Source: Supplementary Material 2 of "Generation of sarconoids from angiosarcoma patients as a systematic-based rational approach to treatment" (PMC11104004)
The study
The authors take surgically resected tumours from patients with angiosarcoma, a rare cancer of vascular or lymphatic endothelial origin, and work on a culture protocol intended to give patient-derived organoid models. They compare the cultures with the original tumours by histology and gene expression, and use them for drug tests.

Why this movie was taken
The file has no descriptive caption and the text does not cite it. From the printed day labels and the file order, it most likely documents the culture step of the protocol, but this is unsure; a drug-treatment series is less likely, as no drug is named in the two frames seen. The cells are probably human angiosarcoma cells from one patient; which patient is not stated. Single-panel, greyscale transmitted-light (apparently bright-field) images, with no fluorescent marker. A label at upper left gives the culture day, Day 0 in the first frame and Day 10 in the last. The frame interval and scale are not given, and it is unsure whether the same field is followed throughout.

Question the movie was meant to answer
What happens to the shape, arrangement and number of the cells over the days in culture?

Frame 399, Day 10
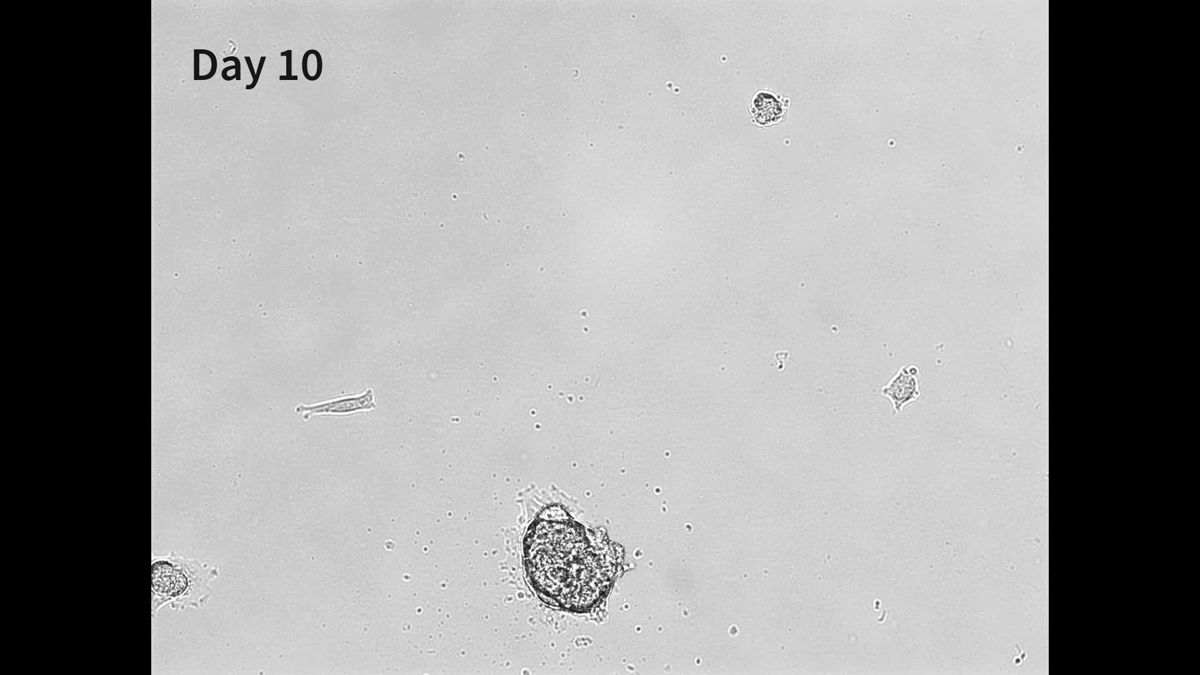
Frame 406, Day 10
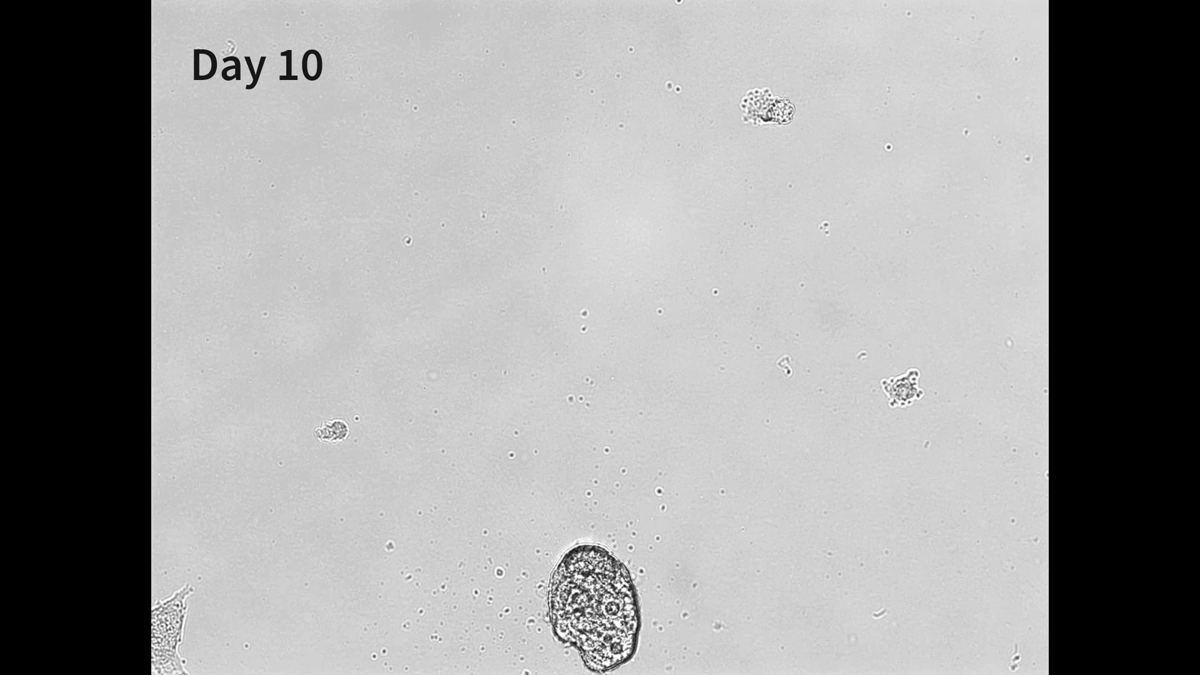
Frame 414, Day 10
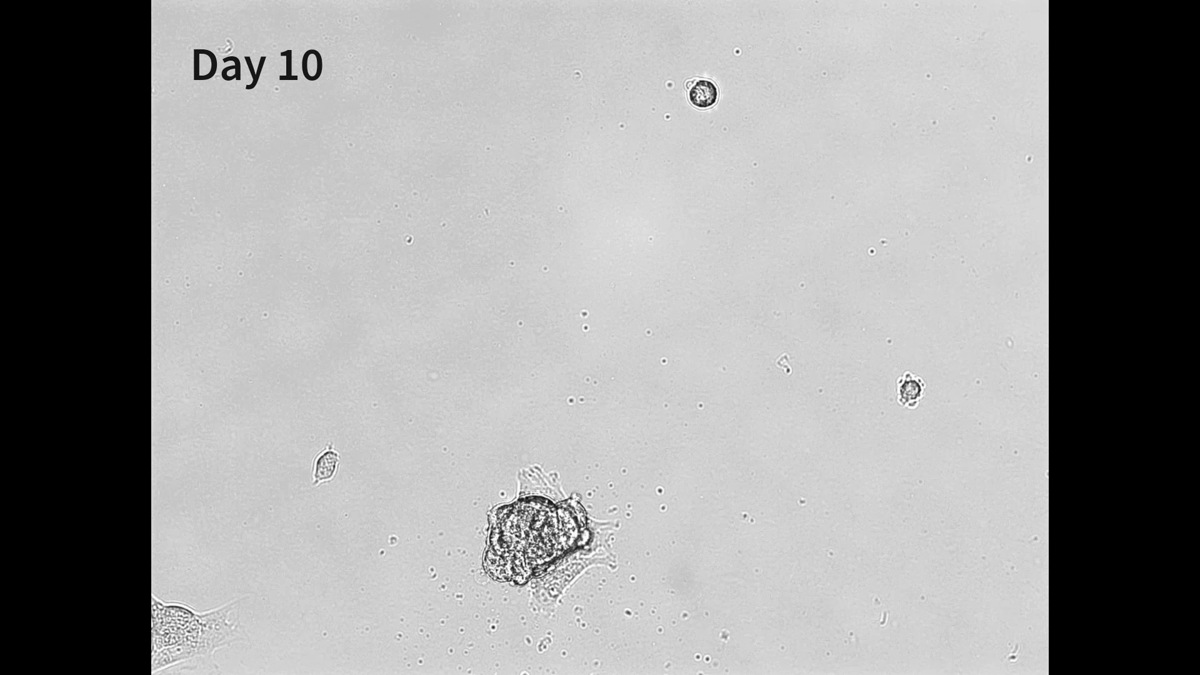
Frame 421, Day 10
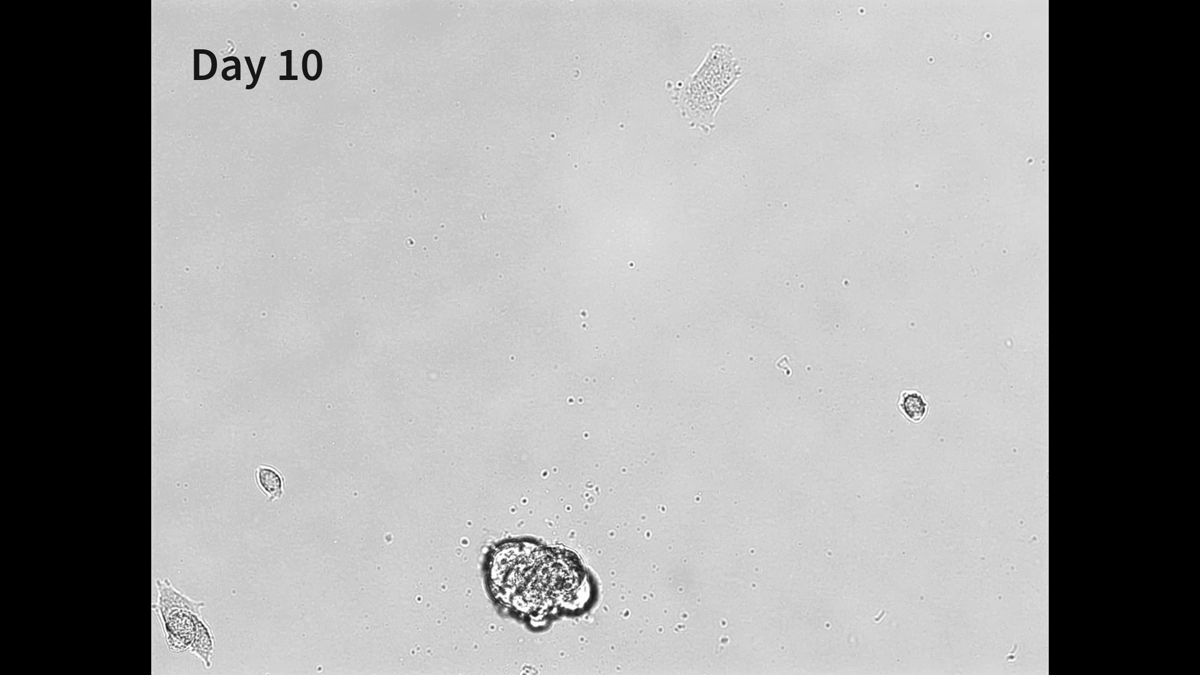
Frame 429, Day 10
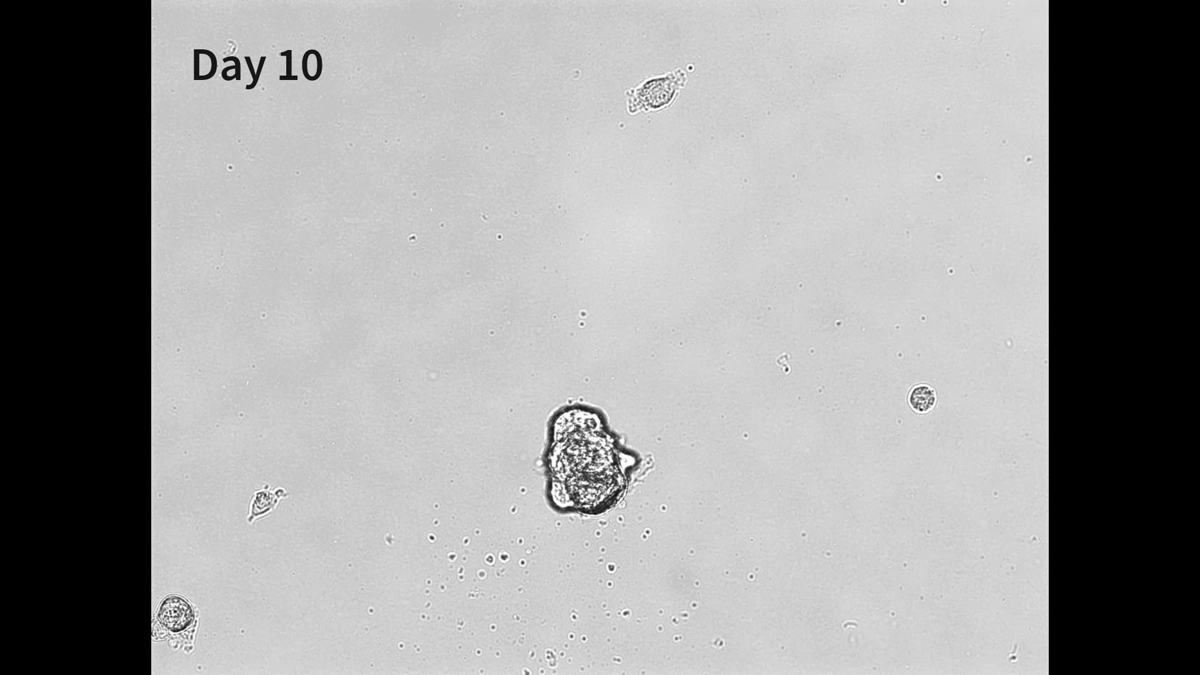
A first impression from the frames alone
The aggregate's fringe is present and absent in alternate images, as in a grip-and-release cycle. Frames show seven successive recorded images: ragged fringe (399), smooth oval (406), fans (414), none (421), a single local fringe (429), none (436), fan (450). The alternation is strict in this short run and the notes did not report it as a rhythm. Inference: cortical contraction and integrin-based spreading may alternate as a relaxation oscillation of the whole aggregate. With images probably about five hours apart this is at the sampling limit, so a faster rhythm could be aliased to it, and seven images could alternate by chance.

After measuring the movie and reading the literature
Tumour clump re-grips the dish, without a rhythm
One compact clump of cultured angiosarcoma cells lost and regained its thin spread edge twice in nine images taken about five hours apart, but the changes follow no regular beat.

In this movie, angiosarcoma cells contract from a network to a star and then, at the Day 10 label, to one compact clump. The first reader saw its thin edge appear and vanish in alternate images and proposed a grip-and-release oscillator.

The claim that fails comes first: there is no established rhythm. The record is one clump in nine images, about 4.8 h apart if the labels are to scale. The reader began at 399, leaving out two earlier fringed images, and counted a tiny tuft at 429 as a fringe. By measured area, 429 is at debris level and shares the thick dark rim of bare images 421 and 436. The series then reads fringe, fringe, fringe, none, fringe, none, none, none, fringe. It zigzags under 0 of 9 threshold settings, and the selected seven images under 1 of 9, where random values would zigzag in 11% of cases. A faster rhythm cannot be excluded at this sampling.

What is seen is real: 5 of 9 images show a fringe, with two losses and two returns. One loss and one return rest on 406, where the clump nearly touches the bottom of the field. Debris sharpness and background brightness stay constant, so focus and exposure are not the cause. Less fringe goes with a darker rim (rho -0.67, p 0.028, n=9), though bare image 406 is an exception.

The cause is untested. The likeliest account is an irregular, weak grip after contractile collapse, since the fringe re-forms on different sides. The published workflow ends in an uncoated flask, but the movie's surface is not stated. If a lost fringe frees the clump, it should move more when bare. Its two largest steps, 130 and 133 px, do fall among rounded images, but over all eight steps the link is not established (p 0.077-0.27), and one 93 px step accompanies a returning fringe. A neighbouring cell moved only about 11 and 13 px during the two largest steps, so the field did not shift; passive rolling of the clump remains possible. That cell is out of step with the clump in at least 2 of 9 images, weak evidence against a culture-wide stimulus.

The source paper shows the workflow but nothing I could open describes the fringe; the image of Fig. S1a could not be opened. Repeated protrusion and retraction at aggregate margins is known (PMC11285874), as is collapse and detachment of stem-cell spheroids (PMC7081039). What is left is one instance of a tumour clump regaining a foothold, of low interest without many clumps, minute-scale imaging and a feeding log.

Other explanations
1. True contraction-adhesion relaxation oscillator (about 5%). For: 2 losses and 2 returns. Against: lag-1 not negative over nine images, zigzag in 0 of 9 settings, three bare images in a row, changing sides. A period under about 10 h would be aliased and is not excluded.
2. Passive detachment, rolling and resettling by flow, feeding or handling (about 20%; may combine with the best explanation). For: 130 and 133 px steps while rounded. Against: over the same two steps the right-hand satellite cell moved only about 11 and 13 px (positions), although it was fully round at 429, so the field did not shift and this cell was not swept along. A clump may still be moved more easily than a single cell. No feeding log.
3. Culture-wide stimulus (about 5%). Against: in 2 of 9 images the satellite is clearly out of step: round at 391 with the clump fringed, spread at 436 with the clump bare. For: it is also rounded at 421 and 429, when the clump is bare. One cell, by eye.
4. Focus, exposure or overlay artefact (about 2%). Against: sharpness and background constant.
5. Death blebbing (about 3%). For: the satellite cell carries blebs or beads in several images. Against: the aggregate forms broad lamellae again at 444. No viability marker.

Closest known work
Nearest: PMC11285874 (opened): adherent cell aggregates on micropatterns repeatedly extend and retract a marginal monolayer, with detachment and inward flow, called cyclic. Same: transient adherent margin of an aggregate. Differs: confined, local protrusions, minutes-scale sequence shown; here the whole fringe is gone in some images about 5 h apart.
PMC7081039 (opened): mesenchymal stem cells on ordinary dishes form a net, retract, become spheroids and gradually detach, filmed live. Same: collapse and detachment. Differs: no re-spreading in the passages read.
PMC6815607 (opened): loosely adherent stem cells form spheroids in 3-6 days.
PMC12590526 (opened): ovarian cancer spheroids collapse and recover over hours, but by lumen fluid.
PMC11942067 (opened): stem cell spheroids spread when seeded on plastic or glass.
PMC10670461 (opened): flow makes adherent cancer cells round, roll and detach.
PMC7380942 (abstract only): Rac1/Rho oscillations in single migrating cells.
Left as new: only the instance, one angiosarcoma aggregate re-forming a fringe after being bare.

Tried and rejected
First segmentation merged debris with the footprint; replaced by a core/ring method checked on overlays and nine settings. Rim darkness gave lag-1 +0.39, no alternation. Fringe against movement: right direction, not established (p 0.077-0.27, 8 steps). Debris registration recovered a shifted copy exactly but real pairs correlate only 0.07-0.18 near zero shift; a spot fixed near (362, 627) in most images suggests a fixed optical pattern, so this test says nothing about stage drift and was replaced by the satellite cell. My first draft said satellite cells hardly move; measured, the right-hand one shifts from about 1 to 38 px per step (positions). Star images before 384 have no valid core and could not extend the series. Several searches returned mostly materials physics.

